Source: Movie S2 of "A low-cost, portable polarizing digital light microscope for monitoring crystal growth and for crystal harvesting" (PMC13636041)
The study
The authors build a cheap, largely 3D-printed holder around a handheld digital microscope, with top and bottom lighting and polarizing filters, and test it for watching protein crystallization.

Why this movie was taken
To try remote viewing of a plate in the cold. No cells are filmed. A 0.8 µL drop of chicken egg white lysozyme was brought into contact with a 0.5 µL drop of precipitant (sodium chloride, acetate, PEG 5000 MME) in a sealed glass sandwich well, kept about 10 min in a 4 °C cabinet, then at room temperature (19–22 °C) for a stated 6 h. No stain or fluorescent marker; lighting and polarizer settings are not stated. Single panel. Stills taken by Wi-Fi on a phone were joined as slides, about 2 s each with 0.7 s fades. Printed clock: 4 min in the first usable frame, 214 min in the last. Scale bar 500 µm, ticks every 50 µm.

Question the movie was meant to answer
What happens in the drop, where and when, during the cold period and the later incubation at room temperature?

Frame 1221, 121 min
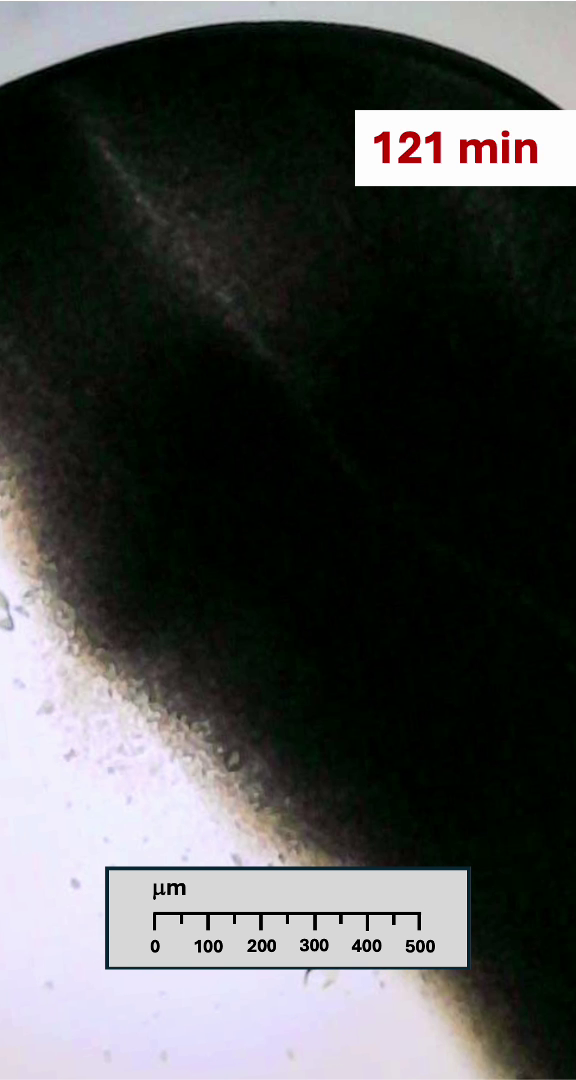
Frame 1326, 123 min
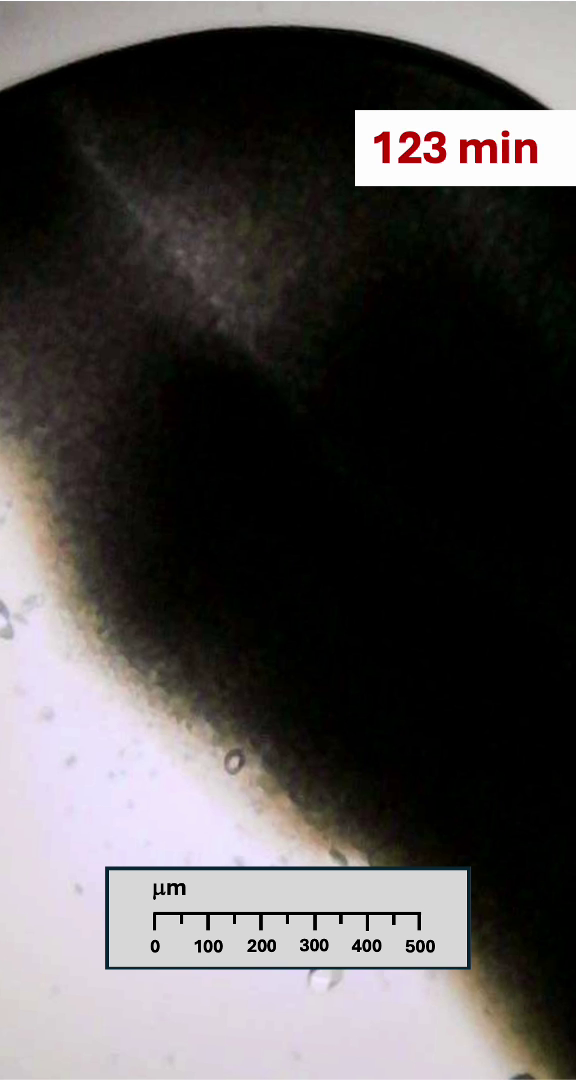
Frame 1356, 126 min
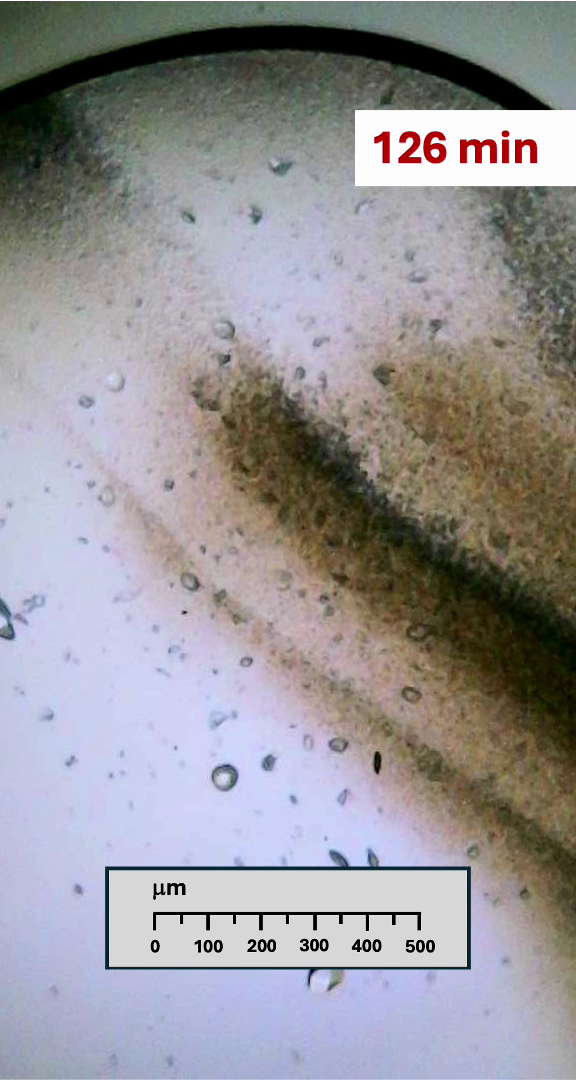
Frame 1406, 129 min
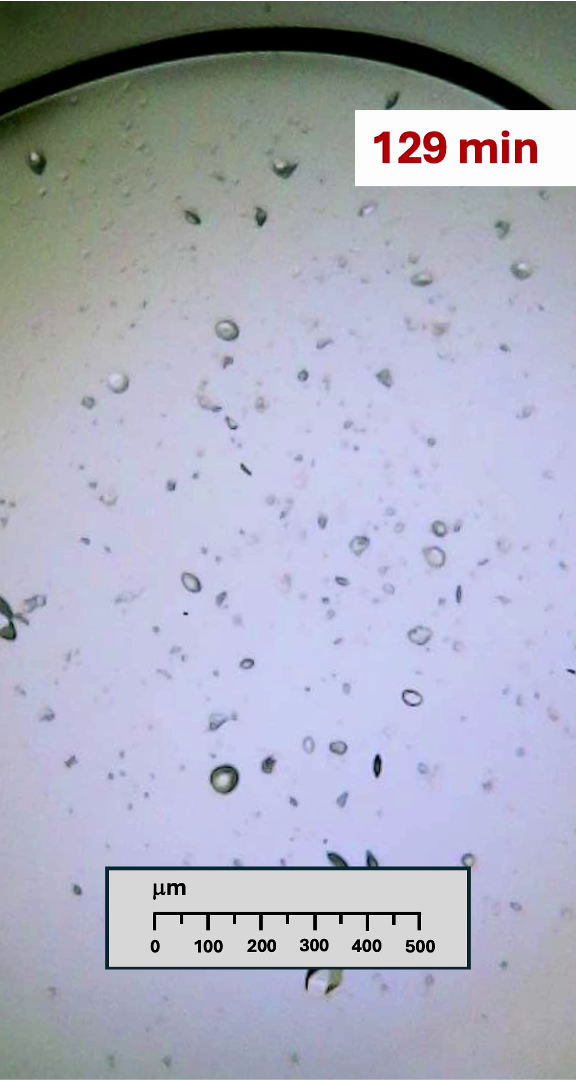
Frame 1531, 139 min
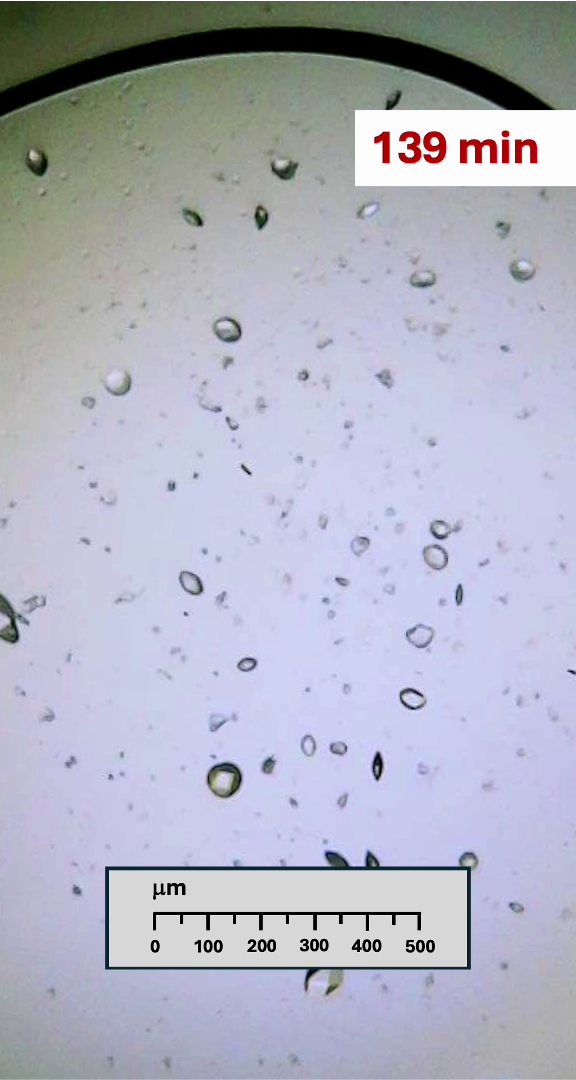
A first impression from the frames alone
Two hours of opacity vanish within about six printed minutes while crystals survive, far later than the stated 10 min cold step. Frames: the zone is black at 123 min, a few streaks remain at 126 min, and at 129 min the liquid is clear with about twenty smooth bodies left in it. Known from other work: lysozyme in salt can form a protein-rich liquid on cooling that redissolves on warming. Inference: the opaque phase was reversible and more soluble than the crystals, and the plate was probably warmed near 123-126 min, not near 10 min. If so, the movie records a cloud-point crossing in a crystallizing drop and its stated schedule is wrong or incomplete. Temperature is not shown and the printed times may be unreliable.

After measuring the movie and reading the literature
Cold-clouded lysozyme drop clears on warming, crystals remain
A protein drop that was opaque for well over an hour cleared within a few successive photographs while its crystals stayed and kept growing, which the paper explains as cold-precipitated protein dissolving on return to room temperature, although the movie's printed clock does not fit the stated ten-minute cold step.

What cannot be tested comes first: there is no temperature record, no original timestamps, no second cold run and no re-cooling of the cleared drop. The event is seen once, in one drop.

The event itself is real. An opaque band is present at 13 printed minutes, covers almost 90% of the central field from 55 to 121 min, thins at 123, is mostly gone at 126 and absent at 129. The background darkens while the core brightens from about 0 to 210 grey levels, so the camera did not do it. Crystals survive: of 28 bodies of at least 30 um at 142 min, 22 had grown since 129 min; 6 had not, several of them looking like debris already present at 4 min.

The explanation is ordinary and the authors give it. Protein came out of solution on cooling as a spreading band, and on re-equilibration at room temperature the precipitate disappeared while crystals continued to grow. The room-temperature movie never clouds. Cooling lysozyme to separate a dense liquid, then warming to dissolve it while crystals grow, is also an established protocol (PMC12155984).

Tracing crystals back corrected my first reading. At all six sites measured in the clear upper region a small body is visible by 13 or 19 min, in clear liquid ahead of the front; five were empty at 4 min and one is confounded by debris. They did not start inside the opaque phase. In the three cleanest, size rises at about 1 um/min from 13 to 19 min, is nearly flat to 35 min, averages only 0.1-0.2 um/min until 129 min, and then rises at 1.3-2 um/min. This fits a drop that stayed cold until about 121-123 min, when the image also shifts by about 5 px. It does not prove it: precipitate could have starved the crystals, defocus affects such small bodies, and growth at 13-19 min was brisk although the band was already there.

The printed clock is faulty in places. Two different slides are stamped 189 min although crystals grew 12 um between them, and apparent growth jumps between 0.3 and 5.3 um/min in step across crystals, whereas Movie S1 is smooth. A tenfold error over the 20 opaque slides seems unlikely but is not excluded. I favour a cold period of roughly 100-110 min, against the caption's 10 min.

The specific cloud-point claim is unproven. The fringe is granular, no coalescence is seen, and the authors say precipitate. The finding is real, ordinary and already reported; what remains is a note on schedule and stamps.

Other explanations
1. Stamps wrong and the cold step really about 10 min (10-15%). For: 189 used twice, several intervals off. Against: 20 opaque slides stamped from 13 to 121 min. If those spanned only 10 min, crystals would have had to grow 12-15 um between the 35 and 129 min slides in a few real minutes, about possible at room-temperature rate but not in the cold; so crystal growth weakens this rival but does not exclude it.
2. Room temperature from about 14-20 min on, clearing due to mixing or to crystals consuming protein (4%). Against: no band in the room-temperature control, three-slide collapse, authors' statement.
3. Optical cause: dew, lighting, exposure, polarizer (2%). Against: background and core change in opposite directions, partly dissolved streaks resolved at 126 min. Dew or defocus may blur the 123 min slide.
4. Amorphous or gelled precipitate versus protein-rich liquid: both fit the clearing; undecided, about even.
5. Surviving bodies are all debris: rejected for 22 of 28 that grow, accepted as possible for 6 of 28.

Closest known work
PMC13636041 (source, opened): same drop, same event, same explanation; left over are only timing and stamp errors.
PMC12155984 (nearest other paper, passages opened): lysozyme/NaCl cooled below its phase-separation temperature, held, then warmed 2 C above it to dissolve the protein-rich liquid while crystals grow. Same sequence as a deliberate protocol; differs in pH 7.4, no PEG, measured temperature and yield, -15 C quench. There LLPS promotes nucleation; here the crystals that could be traced appeared before the front reached them.
PMC7889528 (passages opened): lysozyme cloud-point detection by imaging small volumes.
PMC4886980 (passages opened): lysozyme crystals dissolved and regrown by temperature under live imaging; not a cold precipitate.
PMC13258223 (opened, searched terms not found; abstract): models lysozyme-NaCl boundaries. PMC9855436, PMC4498701: abstracts only.

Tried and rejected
My own earlier claim that crystals nucleated within the opaque phase before warming: tested by tracing sites back and contradicted at every site measured in clear liquid (6 of 6 visible by 13 or 19 min). Auto-exposure as cause: rejected. Image sharpness as an independent thermometer: falls from 0.0096 to about 0.0016 and recovers, but exposure and clipping change too, so not used. Early debris registration has correlations of 0.3-0.7, so site matching at 4 min has several pixels of error and was checked by eye. The arc fit failed at 4 min. A random-site control has depths up to 43-73 grey levels at its 90th percentile because debris is common, so depth alone does not identify crystals; identity rests on absence at 4 min and later growth. Dissolution as the cause of rounded outlines at 126-139 min: not supported, measured crystals enlarge throughout. Sizes at sites crossed by the front (329,227 after 19 min) are segmentation failures and were dropped. Literature searches on PEG-NaCl-lysozyme clouding found nothing closer.

